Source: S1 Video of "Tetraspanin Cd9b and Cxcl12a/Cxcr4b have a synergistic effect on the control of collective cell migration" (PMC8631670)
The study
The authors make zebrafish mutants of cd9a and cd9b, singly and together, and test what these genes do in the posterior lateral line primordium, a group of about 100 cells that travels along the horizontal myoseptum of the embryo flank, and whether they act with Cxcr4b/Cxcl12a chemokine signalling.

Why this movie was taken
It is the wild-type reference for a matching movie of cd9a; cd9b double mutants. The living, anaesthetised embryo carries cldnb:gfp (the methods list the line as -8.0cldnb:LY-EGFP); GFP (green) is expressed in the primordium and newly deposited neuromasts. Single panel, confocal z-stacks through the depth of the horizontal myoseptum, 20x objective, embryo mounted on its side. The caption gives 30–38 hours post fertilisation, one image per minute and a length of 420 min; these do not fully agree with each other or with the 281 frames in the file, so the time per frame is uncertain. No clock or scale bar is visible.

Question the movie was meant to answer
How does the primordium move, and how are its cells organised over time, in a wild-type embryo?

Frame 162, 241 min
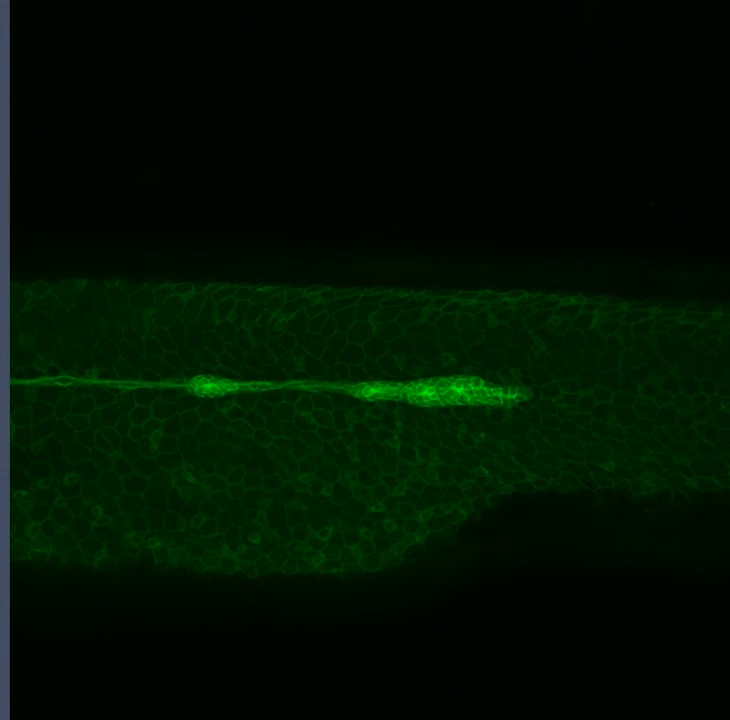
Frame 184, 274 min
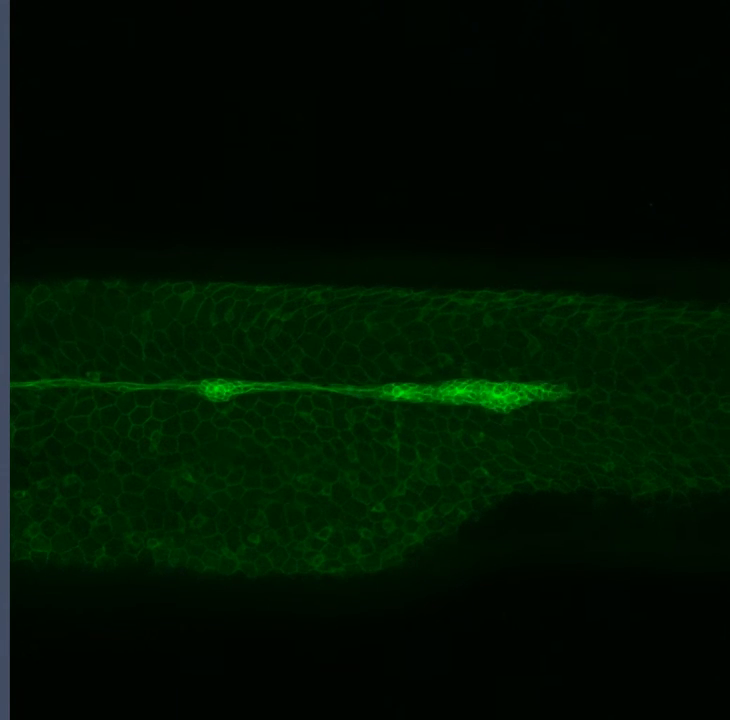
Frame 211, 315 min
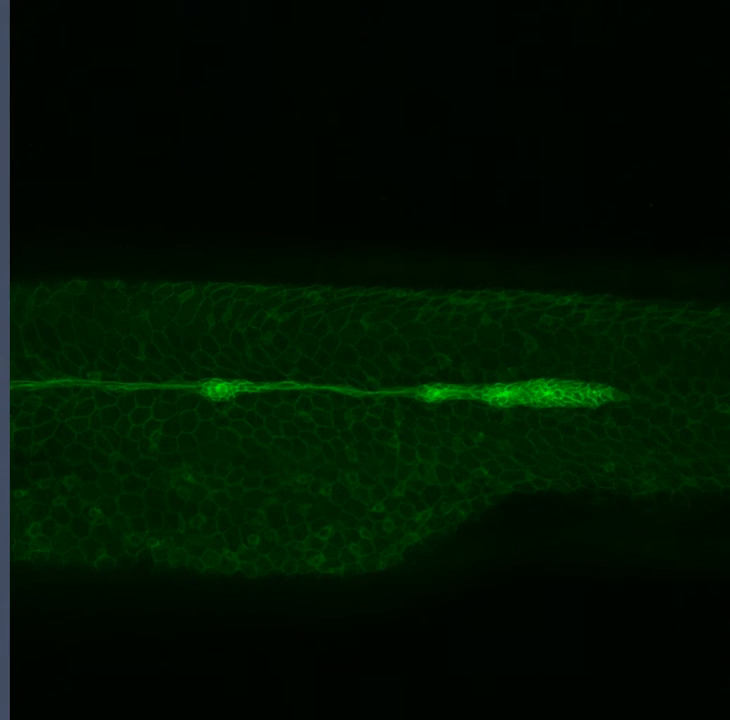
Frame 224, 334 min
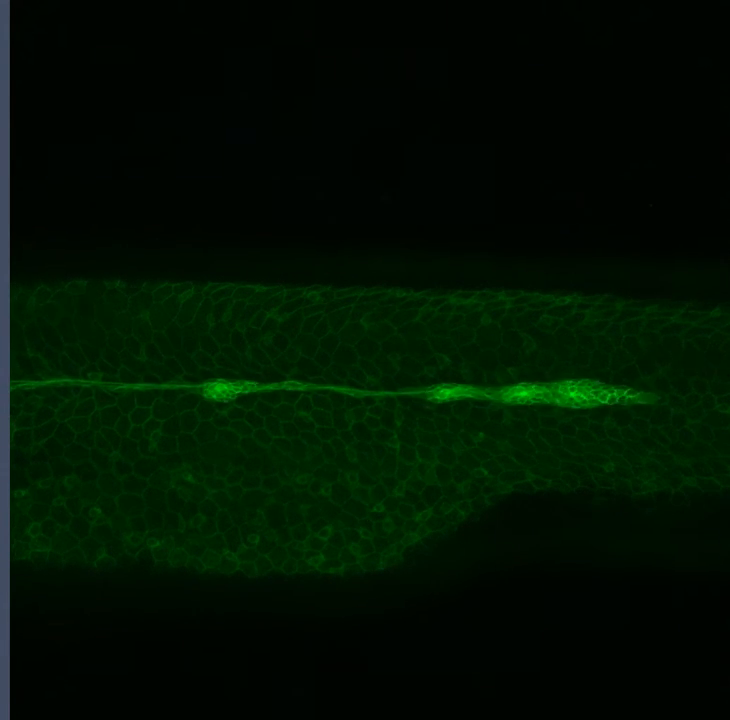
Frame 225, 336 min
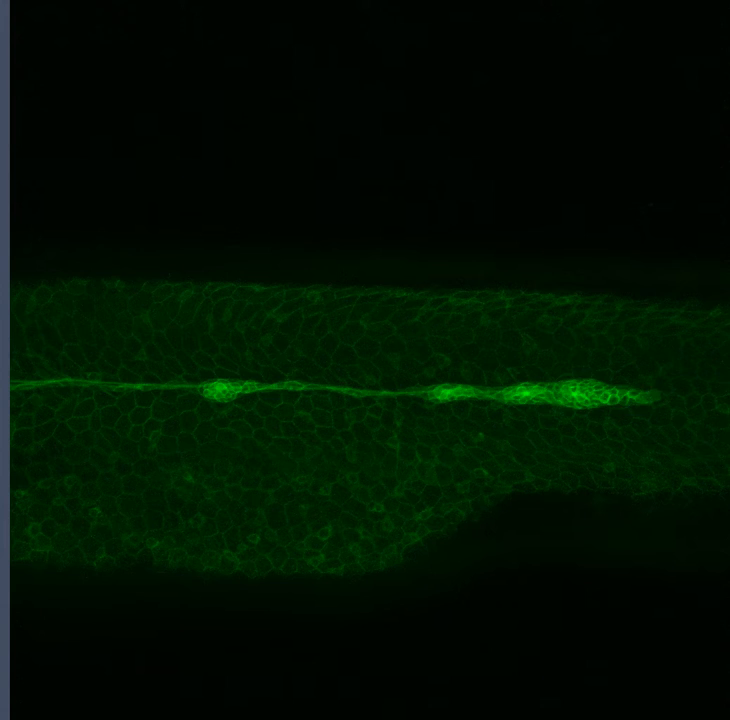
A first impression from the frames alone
Each released rosette stops roughly half an hour after the next rosette begins to separate. Seen: the second rosette's neck appears from about 224 min and the first cluster drops to its slowest creep after about 258 min. The third rosette's waist appears from about 324-328 min and the second cluster stops by about 360 min. Both delays are about 35 min. Inference: stops may be coupled along the chain. When the next rosette loses motility it may stop passing pull backward, so the cluster behind comes to rest and spacing is set by the next release. Two separate maturation clocks, or coincidence, could give the same match, because there are only two events and the first stop is gradual.

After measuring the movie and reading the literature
No fixed delay links neuromast stopping to next release
In this zebrafish movie both released cell clusters do glide to a halt around the time the next cluster starts to pinch off, but the claimed half-hour delay appears only under the most sensitive ways of judging when pinching starts, and whether one event causes the other cannot be told from three stops in two embryos.

The deciding test, cutting the bridge or timing many wild-type embryos, cannot be run on these files. What follows rests on three stops in two embryos, one of them mutant.

As the lateral line primordium crosses the flank it sheds rosettes that glide on briefly and settle as neuromasts. The first reader proposed that each released cluster stops about 35 minutes after the next rosette begins to pinch off, because that rosette no longer passes pull backward.

The stops are real. By two tracking methods the first cluster rests from about frame 177-182 and the second from about frame 239-242. Trunk and belly drift is small and in the opposite direction, and no frames repeat. The reader's first stop time is slightly early.

The equal delay is not robust. A neck deepens over tens of frames, so its start depends on definition. Of 14 criteria measurable for both wild-type events, five place both necks before the stop, seven after and two disagree. Only four give necks first with similar delays, of 32-69 minutes. Against my reading, four more agree as closely with the stop first, so a steady phase relation remains possible. The mutant's one stop, at about frame 131, gives delays from +18 to -71 minutes with the width measures.

On mechanism the evidence is mixed. Patch matching, independent of my hand-guided paths, shows that the next rosette slowed by about 15-25% before two of three stops but by only about 7% before the third. None had stopped. The bridge kept lengthening through all three stops, yet grew wavier around or after both wild-type ones. Weak coupling is therefore neither shown nor excluded. A critical bridge length is unlikely, with gaps of 184, 99 and 119 px at the stop, and a fixed timer from each cluster's own separation also fails.

The best reading is ordinary: rosettes decelerate and settle one after another. With about 90 minutes between stops, a stop always lies near some next-neck time, so loose coincidence says little. The timings and speeds are seen; the shared cycle is inferred.

The source paper states that trailing cells decelerate and are deposited, and plots no speeds in the figures opened (Figs 5, 6 and S5); its reviewers noted that speed was not assessed. The nearest paper, PMC1847803, already describes progressive slowing and settling of trailing groups, and mechanical influence on deposition has been modelled (PMC13405218). What would be new is a stop-to-next-neck relation, and these movies do not establish one.

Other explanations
1. Chain coupling as proposed: about 15%. For: modest slowing of the next rosette before 2 of 3 stops and a wavier bridge in S1. Against: in S1 event 2 the next rosette slowed only about 7%; all three next rosettes were still moving at 0.8 px/min or more just before the stop; the bridge kept lengthening through all 3 stops (129 to 152, 42 to 68 and 67 to 86 px from -10 to +10 frames); 7 of 14 criteria put both S1 stops before the neck.
2. Bridge reaches a set length: about 5%. Against: gaps at the stop are 184, 99 and 119 px.
3. Fixed timer from own separation: about 7%. Against: about 145, 42 and 64 frames.
4. Imaging artefact: about 3%. Against: S1 drift small and opposite, S2 drift about 2 px, no repeated frames.

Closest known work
Nearest: PMC1847803 (opened): trailing groups "slow down at regular intervals and eventually settle"; each deposition is a progressive slowing of around 20 cells. Same: gradual slowing to rest in succession. Left as new: only a timing relation to the next neck, which is not established here.
PMC13405218 (opened): tension and mechanical coupling influence rosette pattern and deposition; the general form of the coupling idea. Differs: no stop-to-next-neck delay in passages read.
PMC12190404 (opened): maturation needed for timely, stable deposition.
PMC5393887 (opened): model arguing that trailing cells are actively motile; deposition left to a later study.
PMC7688310 (opened): trailing-most cells lose the ability to sustain migration and are deposited.
PMC3016277 (opened): cd9b morphant deposition pattern only.
All were read as passages, not in full.

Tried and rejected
My first draft said that the next rosette did not slow before either wild-type stop. That rested on path tracking guided by hand-placed waypoints, whose speeds largely follow the waypoints. Patch matching reproduces the stops but shows an early 15-25% slowing in event 1, so that claim is withdrawn. Peak tracking on summed intensity and on ridge brightness hopped between rosettes before they separated. Dorsal drift patches in a check contained the primordium and were discarded. Checks failed on code errors. dKO intensity necks at 0.80 and above are uninformative because a dip is present from the start. Set bridge length tested and rejected. Bridge waviness is a crude tension proxy; in dKO it shows no clear change at the stop (0.65, 0.37, 0.74 px at -10, 0, +10 frames).

